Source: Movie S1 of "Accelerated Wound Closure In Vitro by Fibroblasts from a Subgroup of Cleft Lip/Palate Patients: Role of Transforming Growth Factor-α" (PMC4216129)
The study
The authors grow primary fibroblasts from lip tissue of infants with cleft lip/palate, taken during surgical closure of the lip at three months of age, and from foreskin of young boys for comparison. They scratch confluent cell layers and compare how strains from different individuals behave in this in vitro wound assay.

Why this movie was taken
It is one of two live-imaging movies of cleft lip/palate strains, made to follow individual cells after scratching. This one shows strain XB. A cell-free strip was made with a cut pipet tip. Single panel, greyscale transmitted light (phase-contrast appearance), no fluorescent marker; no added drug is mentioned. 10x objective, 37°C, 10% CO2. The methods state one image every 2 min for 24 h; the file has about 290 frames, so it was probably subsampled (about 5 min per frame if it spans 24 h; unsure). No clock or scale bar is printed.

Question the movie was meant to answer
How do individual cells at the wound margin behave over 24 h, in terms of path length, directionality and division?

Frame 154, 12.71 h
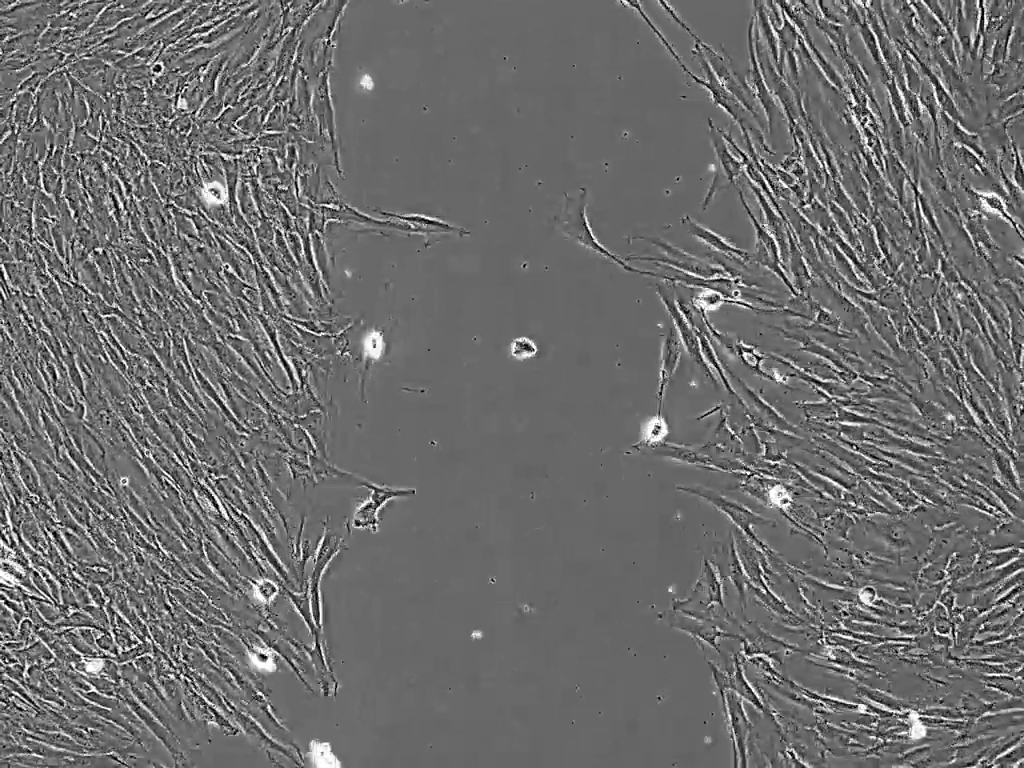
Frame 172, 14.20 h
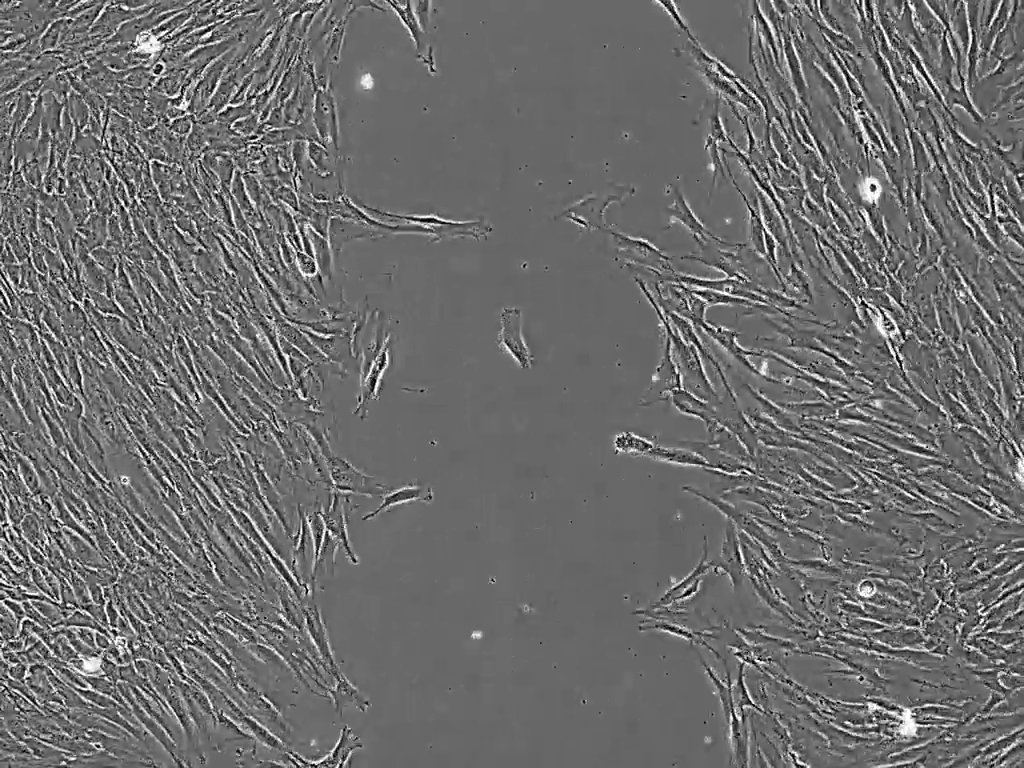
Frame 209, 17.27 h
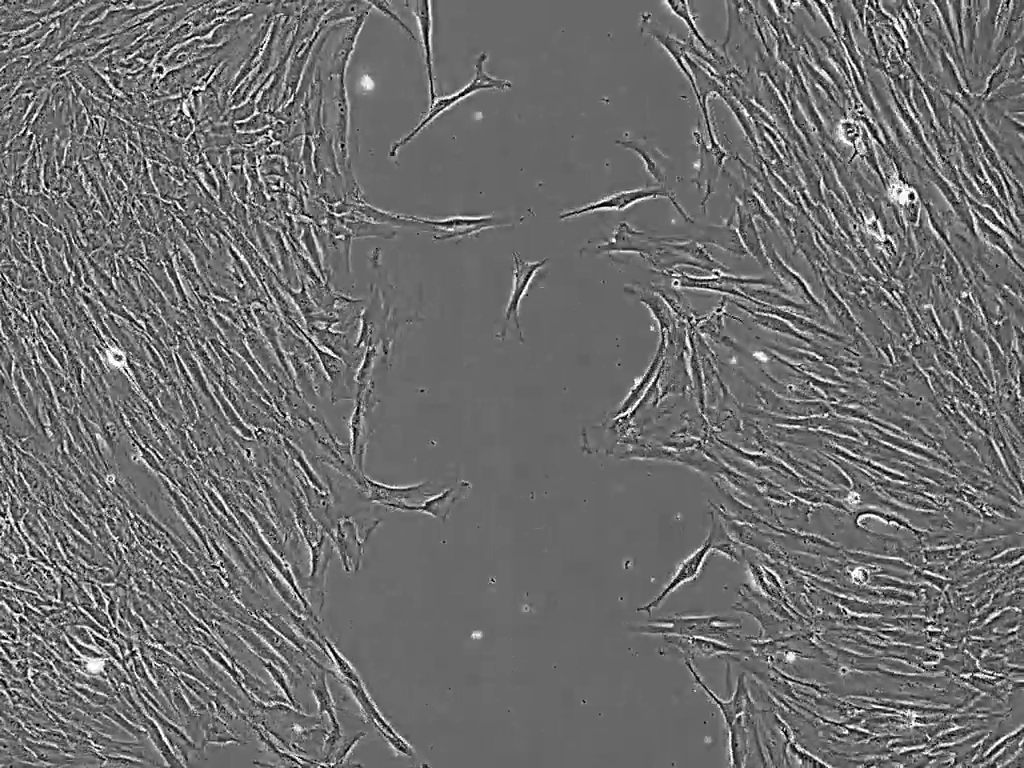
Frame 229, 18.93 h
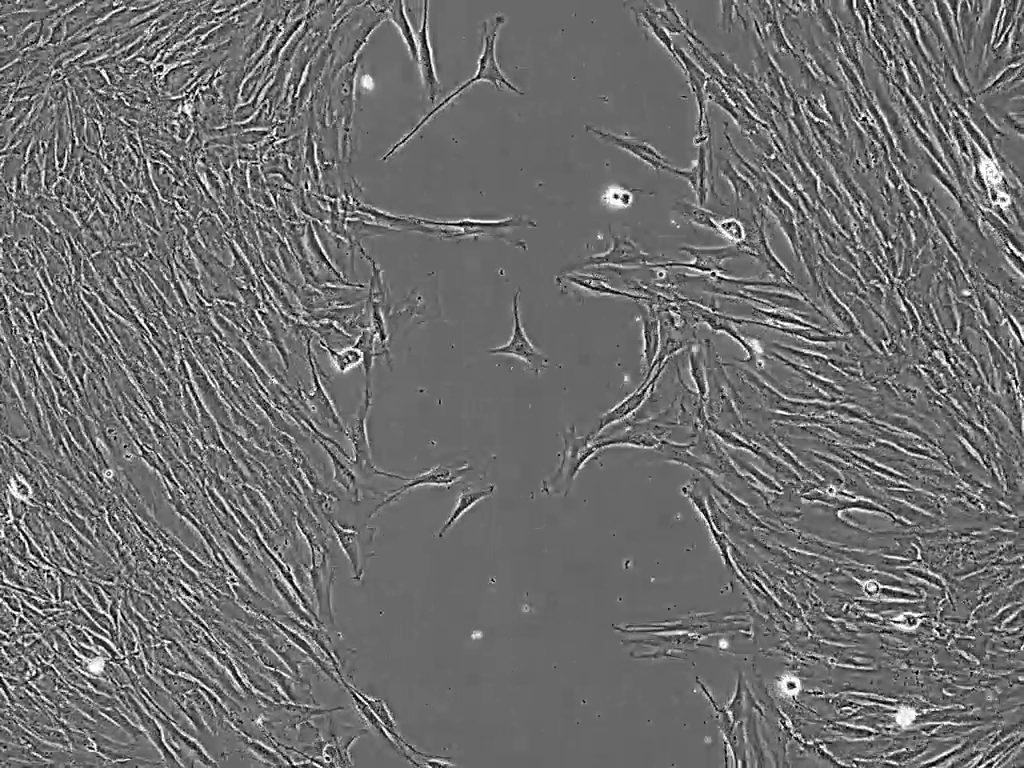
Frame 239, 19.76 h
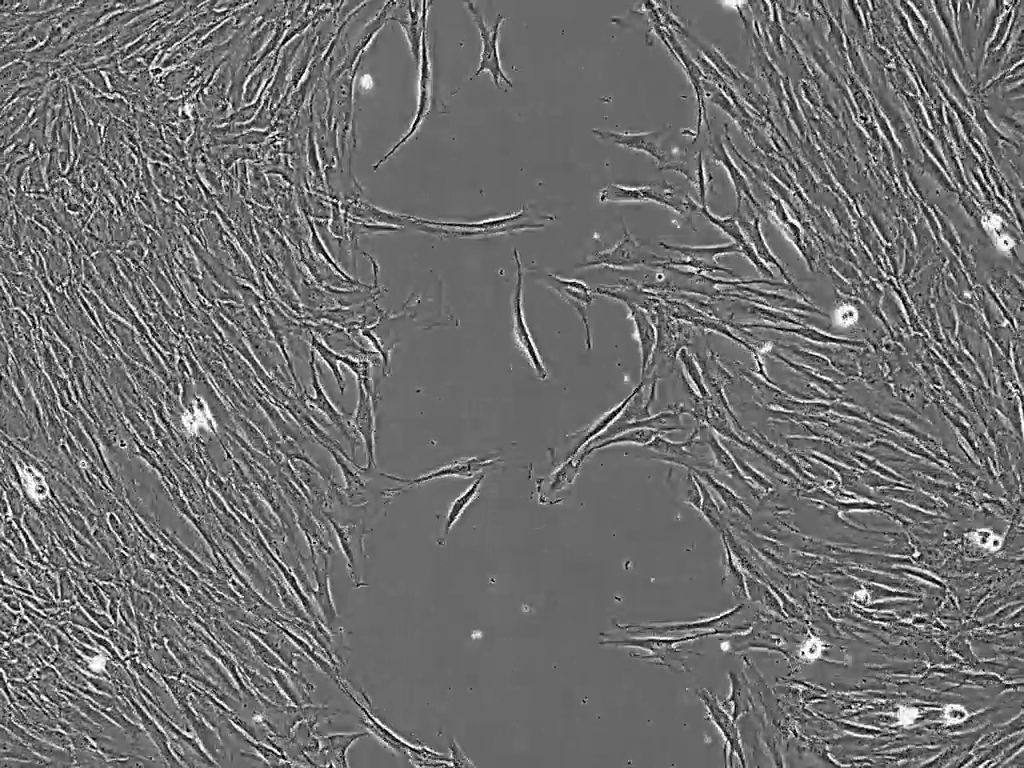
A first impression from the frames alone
A free fibroblast shuttles along one line parallel to the cut, turning about every 2.5-3 h, with almost no drift across the strip. Seen: after about 12.4 h this cell stops gaining ground across the strip. On the contact sheets its body moves along the strip one way (about 14.4 to 15.7 h), back (to about 18.4 h), one way again (to about 21.2-21.7 h) and back (to about 23.3 h), where it rounds and probably divides on the same line. Its sideways deviation looks like a small fraction of its lengthwise travel, although bare substrate lies on both sides. The notes record separate reversals but not this regularity or the confinement to one line. Established: fibroblasts on narrow tracks can repolarise back and forth, and some cells stay within matrix footprints they have laid down. Inference: the cell may be retracing its own adhesive footprint, following a groove left by the pipet tip, or turning back at the cells forming each link. The turn at about 18.4 h seems to occur without clear contact, which argues against contact alone.

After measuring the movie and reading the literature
Free fibroblast retraces one line beside the cut
One loose fibroblast in an artificial wound moved up, down, up and down again along nearly the same line for about nine hours before rounding up, each time growing a new end backwards before the old end let go; what made it turn is not shown.

What could not be tested comes first: adhesion, deposited matrix and dish surface are invisible in this film, and everything below concerns one cell.

A fibroblast that had left the left-hand sheet crossed about half the bare strip by 12.4 h, drew in, respread, and stopped crossing. From about 14.4 h it moved up along the cut, down, up and down again, then rounded, probably to divide.

The first reader's description of the path holds for this 1 cell. It spread 30 px along the strip and 8 px across, on an axis 4 degrees from the cut, though earlier it had moved as much across as along. The field does not drift. A thin track is unremarkable alone, since random persistent walks often give one; three large turns onto the same line are not given by such walks, with the caution that the cell was picked for this behaviour. The turns, at 16.1, 18.7 and 21.2 h, leave two intervals, too few for a rhythm. The 90-px excursion is shorter than the stretched cell, 137 px: the cell shifts its body between two ends rather than patrolling a long track.

In 3 of 3 turns a process extends or advances backwards while the old end stays attached, and the old end retracts later (19, 30 and 71 px), the third confounded by rounding. Letting go therefore completes the reversal and starts none of the three. Two of the three turns lie close to or touch neighbouring cells; the lower one has no visible contact. I favour front-rear switching in a two-ended cell, with neighbours limiting the top, at about even odds. The sequence is seen; competition between ends is inferred.

A footprint remains open. The lower turn stops 6 px short of the cell's earlier limit, as a footprint would predict, but the first upward leg ran 52 px past it, and an older visited route was ignored. Over 90% overlap of later legs follows from any retrace. A groove is unlikely, since this cell crossed the strip and others lie across it or at about 41 degrees.

Movie S2 has no detached cell to compare. The passages and figures read in the source paper give only average path and directionality and wound closure. Footprint-limited oscillation and two-ended reversals are known on printed lanes; what is left is one instance without a lane. Many loose cells, with fibronectin stained after filming, would decide.

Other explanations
1. Self-laid footprint (~28%; may add to the best explanation). Edge test: at the lower turn the leading end stops at y 383, 6 px short of the earlier lower limit (389), and the last leg ends at 380: consistent in 2 of 2 lower ends. Against: the first upward leg went 52 px past its earlier limit (297 to 245) onto fresh ground, stopping near neighbours. The second upper end cannot be scored (mask clipped at 242, contact present). An older visited route to the lower left was not taken although a process pointed that way (216-229). High overlap follows from any retrace. Matrix staining not possible here.
2. Contact inhibition alone (~14%). For: 2 of 3 turns near or touching cells. Against: 1 of 3 without visible contact; thin lamellae could be missed.
3. Groove (~5%). For: axis 4 degrees from the cut. Against: the same cell crossed the strip at 10-12.4 h and lay crosswise at 190-196; link cells run across; 1 other loose cell lies at ~41 degrees; an upper-strip cell turns from crosswise to lengthwise. No line in median images, but compression could hide one.
4. Fixed-period clock (~2%): two intervals only.
5. Drift, splice or tracking artefact (~1%): checks.

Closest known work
Nearest: PMC8257581 (opened, passages). Single MDCK cells on printed lines oscillate and turn at the edges of their own footprint, with growing amplitude; a subset of RPE1 oscillate without growth. Same: back-and-forth over visited ground, turning near its former limit. Differs: printed geometry and many cycles; here unpatterned strip, one primary fibroblast, under two cycles.
PMC11062138 (opened, passages): review of 1D mesenchymal migration; two-ended protrusion competition, stick-slip and spontaneous reversals, fibroblasts included; long-lasting rear protrusions favour reversal. Same as the sequence seen in 3 of 3 turns. Differs: lanes impose the line.
PMC3773336 (not opened, abstract): direction change after contact on 1D patterns. PMC5473823 (not opened, abstract): fibronectin and fibroblast persistence.
Left as new: only that one primary fibroblast does this on an unpatterned scratch strip.

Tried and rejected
Drift or splice rejected. First segmentation lost the cell after frame 244 on contact; it was replaced by one clipped at hand-set lines for frames 241-276, so the top tip there reads 242-245 by construction and the centroid is slightly biased; the legs remain visible by eye. A check failed. A clock: velocity autocorrelation dips at ~2.5 h and recovers near 4.6 h, which with under two cycles only restates the turns. End release as trigger: rejected by timing, 0 of 3. The 206-207 tip jump in a check is the thin tail dropping below threshold. Rotation null for footprint: non-diagnostic. Nearest-cell gap has a 3-px floor and can catch debris (6 px at frame 180). The comparison-cell track caught a neighbour in its first rows, so its SD ratio is not used.

